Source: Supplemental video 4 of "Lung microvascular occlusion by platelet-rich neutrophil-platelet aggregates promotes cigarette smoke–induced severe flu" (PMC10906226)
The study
The authors expose male C57BL/6J mice to room air or cigarette smoke for 4 weeks, then give intranasal influenza A virus (PR/8/34 H1N1) or vehicle, and film the lung of live, anaesthetised, ventilated mice by multiphoton intravital microscopy to see how blood cells behave in the small vessels.

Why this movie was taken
It is the room air plus flu (no smoke) mouse at day 4 after infection, to be compared with vehicle and smoke plus flu mice and with day 2. Single panel, 2D time series. Purple (pseudocolour): FITC-dextran in the blood, marking the microcirculation. Red: neutrophils (anti-Ly6G). Green (pseudocolour): platelets (anti-CD49b). Erythrocytes are unlabelled and appear as dark cells within the purple dye; alveolar air spaces without dye appear as black polygons. The printed clock runs from 0.00 to 5.04 s over 78 frames, about 15 frames per second. Field about 256 µm wide; scale bar 50 µm.

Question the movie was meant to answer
How do erythrocytes, neutrophils and platelets behave in the lung microvessels at this time, and do neutrophils and platelets associate?

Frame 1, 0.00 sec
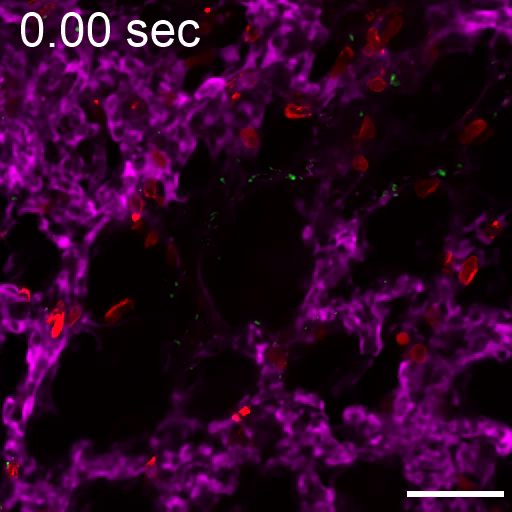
Gas exchange in the mouse lung depends on a dense capillary mesh in the walls between alveoli. Erythrocytes deform to pass through these narrow segments, and neutrophils, which are larger and stiffer, squeeze through more slowly, so even a healthy lung holds a marginated pool. Influenza adds inflammatory signals that can retain neutrophils and activate platelets. Here, four days after infection without smoke, the movie tests whether blood still flows and whether the two cell types bind each other.

FITC-dextran plasma fills much of the network around dark airspaces, and the unlabelled profiles outlined by dye are probably erythrocytes, so much of this bed is open to plasma. The walls around the central and upper-right alveoli carry little dye; they may be poorly perfused or partly out of the optical plane. Dozens of Ly6G-positive neutrophils are scattered through the field, mostly singly, some rounded and others elongated as if fitted to a capillary. Platelets appear as small specks, several strung along the dye-poor walls. Most lie apart from neutrophils, though a few are close, and one overlaps a neutrophil near the lower-left edge. Overlap in one optical section does not prove binding, and only later frames can separate flowing from arrested cells.

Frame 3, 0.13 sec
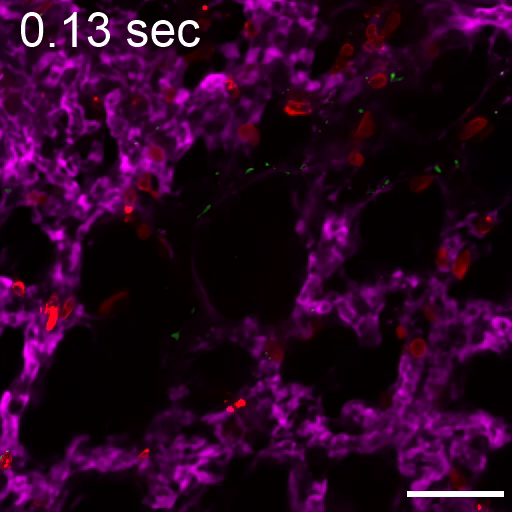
Blood is moving through much of the capillary bed while most neutrophils stay put, so flow and retention coexist in these walls. Within 0.13 s, the dark profiles in the FITC-dextran plasma rearrange in many segments, consistent with erythrocytes passing faster than individual cells can be followed. Nearly all recognisable Ly6G-positive neutrophils keep their positions relative to their neighbours and the alveolar walls. They and the walls shift together by a few micrometres, as expected from breathing or heartbeat, so this is not crawling. The neutrophil beside the left airspace dims as it probably leaves focus.

Platelets behave less uniformly. A cluster and several specks in the upper-right region persist, suggesting brief arrest, whereas specks along the walls around the central alveolus appear, vanish or stretch into streaks. Some are probably flowing, so these dye-poor walls may be perfused after all, though focus changes contribute. Platelet signal still overlaps the lower-left neutrophil, but 0.13 s is too short to establish stable binding.

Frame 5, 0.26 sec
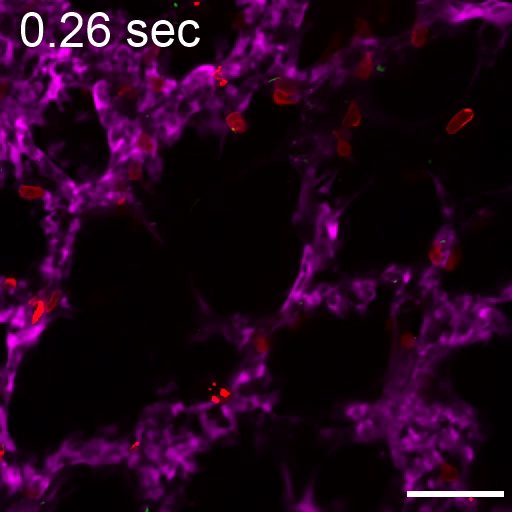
The lung moves substantially over this interval, probably with ventilation, while the neutrophils remain lodged in its walls. Neutrophils and septa shift together by roughly 8 µm, and the cells keep their places relative to their neighbours. The rod-shaped neutrophil in the upper-right wall sharpens into a Ly6G-bright outline, as expected of a surface marker on a cell moulded to a capillary. A new airspace opens within the upper-left mesh and dye-filled capillaries fade around the central alveoli, so the optical section has probably reached another depth; this is not evidence that those vessels emptied. Erythrocyte profiles still change, but such motion makes flow hard to judge here.

Most platelet specks fade along with their walls, so focus explains more of their earlier disappearance than I suggested. The elongated platelet beside the central alveolus stays with its wall as it dims, consistent with brief arrest. A small platelet signal now overlaps a neutrophil above that alveolus, but the lower-left pair reaches the field edge, leaving binding unresolved.

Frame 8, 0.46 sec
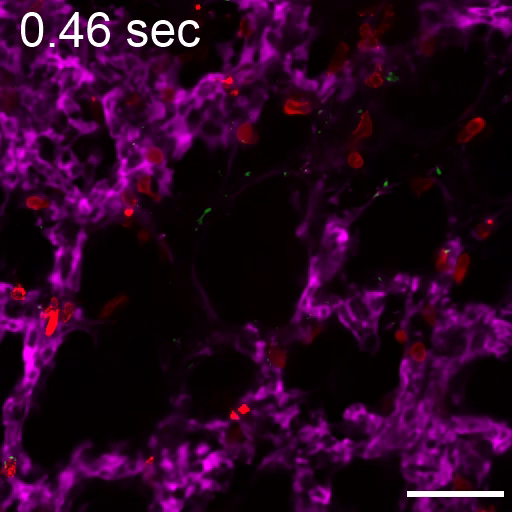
The lung swings back about 8 µm toward its earlier position, and the cells that had faded return in their old places, so the septa moved through the optical plane while their cells stayed lodged. After 0.26 s the bed travels a further 2–4 µm outward, peaks near 0.33 s and then recoils faster than it stretched, as expected of ventilation. Capillary mesh again covers much of the upper-left airspace, and the dim neutrophil beside the left airspace reappears, supporting focus loss rather than departure. Dark erythrocyte profiles rearrange in the dye-filled segments, consistent with continuing flow, though tissue motion contributes.

The elongated platelet beside the central alveolus returns at the same spot on its wall, strengthening the case for brief arrest; the specks that reappear along other thin walls are harder to match. The lower-left neutrophil re-enters with platelet signal still on it. A speck is back on the neutrophil in the right-hand wall after fading at the outermost point, and a faint one still marks the same edge of the neutrophil above the central alveolus as at 0.26 s. All three suggest association, though the fading shows how much depends on focus.

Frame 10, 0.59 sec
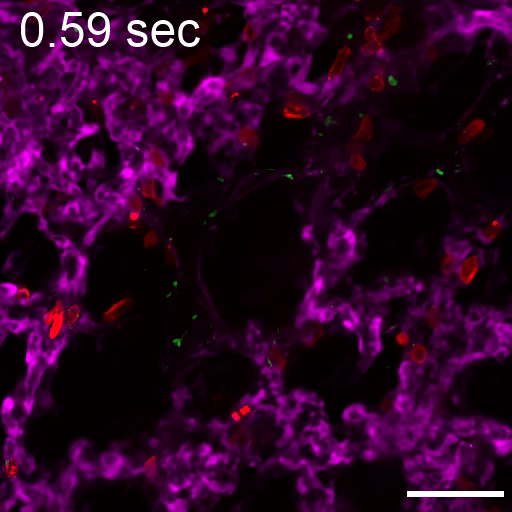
Neutrophils remain lodged as the lung tissue deforms, while the platelets divide into those that hold to the walls and those too mobile or too briefly in focus to follow. Septa on the left move about 3 µm against about 1 µm on the right, and the neutrophils travel with their walls. Several gain sharp Ly6G outlines, whereas one above the left airspace fades almost in place as the mesh around it changes, so focus loss is likelier than release. Dark erythrocyte profiles keep rearranging within the dye.

Beside the central alveolus, the elongated platelet looks more compact but stays at its wall site. Another on the thin wall below it brightens in place, and one on the upper wall also persists, favouring brief arrest. Nearby specks appear or vanish, probably some in flow.

Platelet signal is faint on the lower-left neutrophil and not visible on the dimming right-hand one, so those two associations look weaker at this moment. The neutrophil above the central alveolus keeps a speck on the same edge. A streak lies along the lower-left margin of the neutrophil below the alveolus, where specks also sat at 0.13 and 0.46 s, so this contact is recurrent rather than new.

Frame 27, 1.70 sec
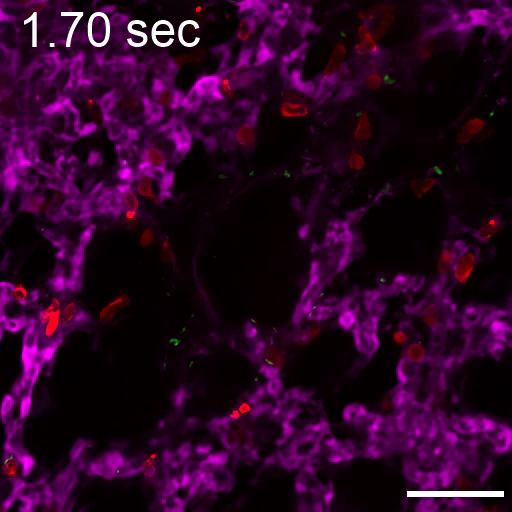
Most neutrophils stay retained for more than a second of continuing flow, while platelets exchange faster. The lung went through two more excursions, peaking near 0.9 and 1.5 s, each exposing the same upper-left airspace as at 0.26 s. With the first peak near 0.33 s, this gives a period of about 0.6 s, which fits ventilation; a mouse heart would beat several times in each. The recognisable neutrophils are back at their earlier sites within about 1–2 µm, so crawling or release is not evident. FITC-dextran still fills the mesh, with rearranged dark profiles, probably erythrocytes passing the lodged neutrophils.

Platelet clusters in the upper-right region, on the upper wall of the central alveolus and on the wall below-left of it remain, strengthening the case for arrest. The elongated platelet beside that alveolus is not visible at 1.70 s, but it resurfaced at the same wall site as each excursion began or ended, so it has probably left focus rather than its wall.

Platelet signal is again visible on the lower-left neutrophil, so its earlier dimming did not prove separation. It also lies along the same margin of the neutrophil below the central alveolus, suggesting repeated or sustained contact, but the same platelet cannot be confirmed.

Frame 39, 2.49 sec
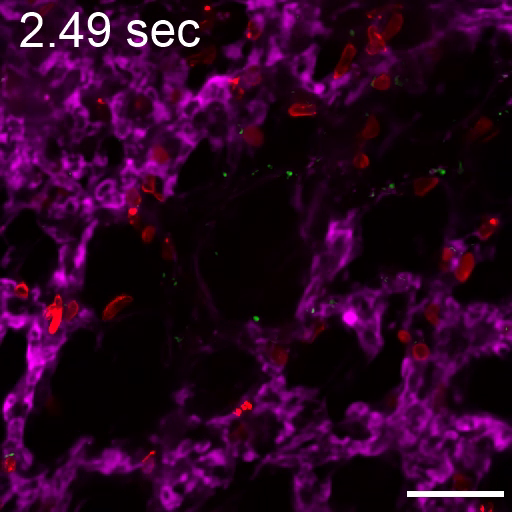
One neutrophil now passes through a capillary while the others stay retained. In the thin wall beside the left airspace, below the bright septal neutrophils, a Ly6G-positive cell appears within about 0.1 s near 1.8 s, where none was visible at the same breath position before. By 2.42 s it has advanced about 8 µm along the wall relative to its neighbours, roughly 13 µm/s, and at 2.49 s it is dimming. That is far too fast for crawling, so blood is probably pushing it through narrow segments.

A ventilation excursion near 2.1 s left a residual shift of about 0–4 µm, varying across the field, and the other recognisable neutrophils moved with their own walls. Dark profiles rearrange throughout the mesh, and a dye ring in the septum right of the central alveolus is now filled, probably because plasma replaced an erythrocyte there.

Platelet signal on the lower-left neutrophil is recurrently visible through this cycle, favouring adhesion over chance passage. It comes and goes on the neutrophil below the central alveolus and is absent now, so that contact is loose or drifts out of focus. Clusters on the upper and lower-left walls of that alveolus keep their sites while brightness fluctuates, and the elongated platelet beside it resurfaced mid-cycle.

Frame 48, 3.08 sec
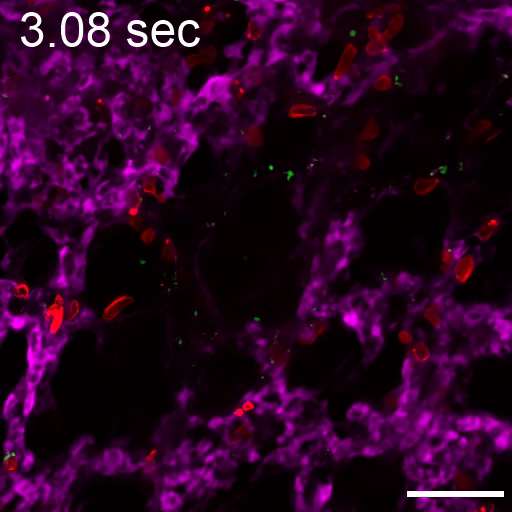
Another ventilator breath stretches the bed without dislodging its retained neutrophils. Excursions near 1.5, 2.1 and 2.7 s put the rhythm at about 100 per minute, plausible for a ventilated mouse. Afterwards these cells return to their sites within about 1 µm. The neutrophil that was passing through the wall beside the left airspace leaves only a faint Ly6G trace, about 8 µm farther along at 3.01 s, so it has probably moved on and out of the plane. Dark profiles, probably erythrocytes, keep rearranging in the dye.

Platelets in the thin wall between the left airspace and central alveolus look more retained than I suggested when I called such specks mostly flowing. Three sites persist for about 0.2 s after the breath, shifting with the neighbouring neutrophil, and the lowest was also occupied before it. Others come and go, so trapping and transit probably coexist there, and little dye need not mean no perfusion.

The lower-left neutrophil regains its platelet signal, now covering about 12 µm² against 5 µm² at 2.49 s, supporting stable association and perhaps further capture. Platelet signal also sits on the dimmer left-septal neutrophil for three consecutive moments after the breath and is gone at 3.08 s, so contact need not become lasting attachment.

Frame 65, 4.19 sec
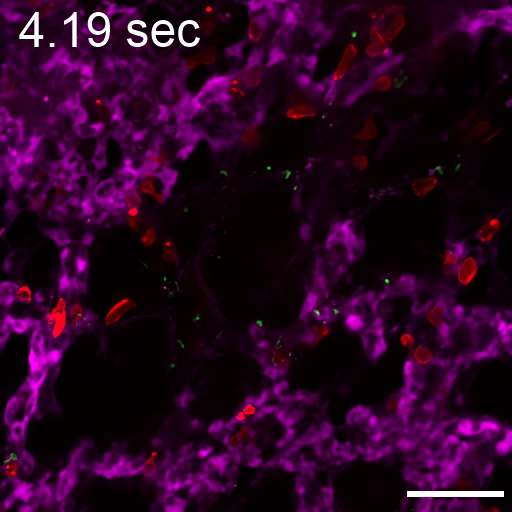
Neutrophils and a subset of platelets stay lodged in the capillary walls for another second while blood keeps passing. Two breaths peak near 3.3 and 3.93 s, in keeping with the same ventilator rhythm; afterwards the retained Ly6G-positive cells return to within about 2 µm of their sites, showing no clear release or crawling. In the left septum, plasma-filled stretches and dark, dye-rimmed profiles keep trading places, probably as erythrocytes pass the retained cells.

Platelets now look more firmly trapped. Specks in the upper-right region, on the upper wall of the central alveolus and at several sites along its left and lower-left walls reappear in place, although others still come and go.

The lower-left neutrophil recovers its platelet signal after both breaths, and the patch peaks at 14–18 µm², larger than in the first two seconds. This favours adhesion and may mean that more platelets were caught, though a slightly different focal level could also show more of them. Platelet signal recurs on the dimmer left-septal neutrophil between the two breaths and over several consecutive moments afterwards. This could be tethering or repeated passage, since the same platelet cannot be confirmed.

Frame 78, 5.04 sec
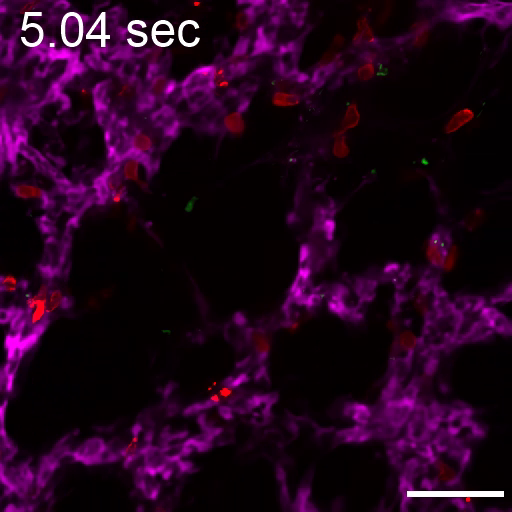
Blood keeps moving past retained neutrophils to the end of the five seconds, and one full breath and the start of the next dislodge none that can be followed. The lung swings out near 4.5 s, returns by 4.65 s and is swinging out again at 5.04 s. The elongated neutrophil beside the left airspace fades at each swing and recovers in place between them, while dark profiles, probably erythrocytes, keep rearranging in the dye.

The lower-left neutrophil carries platelet signal throughout the return, then leaves the field, so it remains the best case for adhesion with no separation seen. Platelet signal on the dimmer left-septal neutrophil is intermittent and shifts position, making the tethering I suggested less likely than repeated passage or loose contact. Platelet signal on the upper-left wall of the central alveolus recurs near the same site during both swings, favouring trapping.

Stable neutrophil–platelet association therefore looks uncommon here, with most neutrophils retained alone; whether infection causes that retention needs the vehicle mouse.

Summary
Lung capillaries keep carrying blood past neutrophils lodged in their walls, while platelets are partly trapped and partly passing. From 0.00 to 5.04 s, FITC-dextran fills much of the mesh, and dark profiles, probably erythrocytes, rearrange around the neutrophils. In the lung generally, capillaries are narrower than neutrophils, which deform to squeeze through [PMC12126238], so some retention occurs without infection. Here nearly all followable Ly6G-positive cells hold their sites. The exception is one neutrophil in the thin wall beside the left airspace, which appears near 1.8 s, advances about 8 µm by 2.42 s and is almost gone at 3.01 s.

The bed stretches by about 12–14 µm with ventilation every 0.6 s, roughly 100 times per minute. At 0.26 and 5.04 s, airspaces open and cells leave focus; at 1.70 and 3.08 s, the same neutrophils are back in place. This separates focus loss from departure.

Platelets recur at sites in the upper-right region and around the central alveolus, favouring arrest, while other specks come and go. A few neutrophils repeatedly carry platelet signal; most do not.

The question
The movie answers partly. Erythrocytes probably keep flowing through the dye-filled mesh, though individual cells and speeds cannot be followed. Neutrophils are mostly retained throughout: compare 0.00, 1.70 and 3.08 s, or 0.26 with 5.04 s, at matching breath positions. One crossing at about 13 µm/s shows that passage still happens. Platelets include retained and mobile populations.

Association occurs but looks uncommon. Of about 47 neutrophils checked near the resting breath position, some 40 carry platelet signal less than a tenth of the time. The lower-left neutrophil, the one in the right-hand wall and the one below the central alveolus carry it in about half of these views, and the one above that alveolus in about a quarter. Overlap in one plane does not prove adhesion. Effects of infection or smoke, and change since day 2, need the other movies.

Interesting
1. Platelets recur along dye-poor walls of the central alveolus, where neutrophils are sparse. These segments may slow or trap platelets independently of neutrophils, or thin walls may simply make platelets easier to see. Platelet aggregates increase in the lung vessels of influenza-infected mice in another study [PMC8632260]. Moderate confidence in the pattern, low in the cause. Breath-gated z-stacks with fibrin and P-selectin labels would test it.

2. The platelet patch on the lower-left neutrophil is larger after about 3.1 s, peaking at 10–18 µm² per breath against 7–8 µm² in the first two seconds. It may be capturing more platelets, but a slow change of focal level could contribute; low to moderate confidence. Longer gated volumes, with and without platelet inhibition or P-selectin blockade, could separate them.

3. Below the central alveolus, a Ly6G-bright pair shows the same scattered fragments at 0.26 and 5.04 s and in each breath between. This could be a damaged neutrophil, debris inside a phagocyte or clustered antibody. The recurrence is fairly certain, its identity is not. Viability dye, macrophage and extracellular-DNA labels, and an isotype control would help.

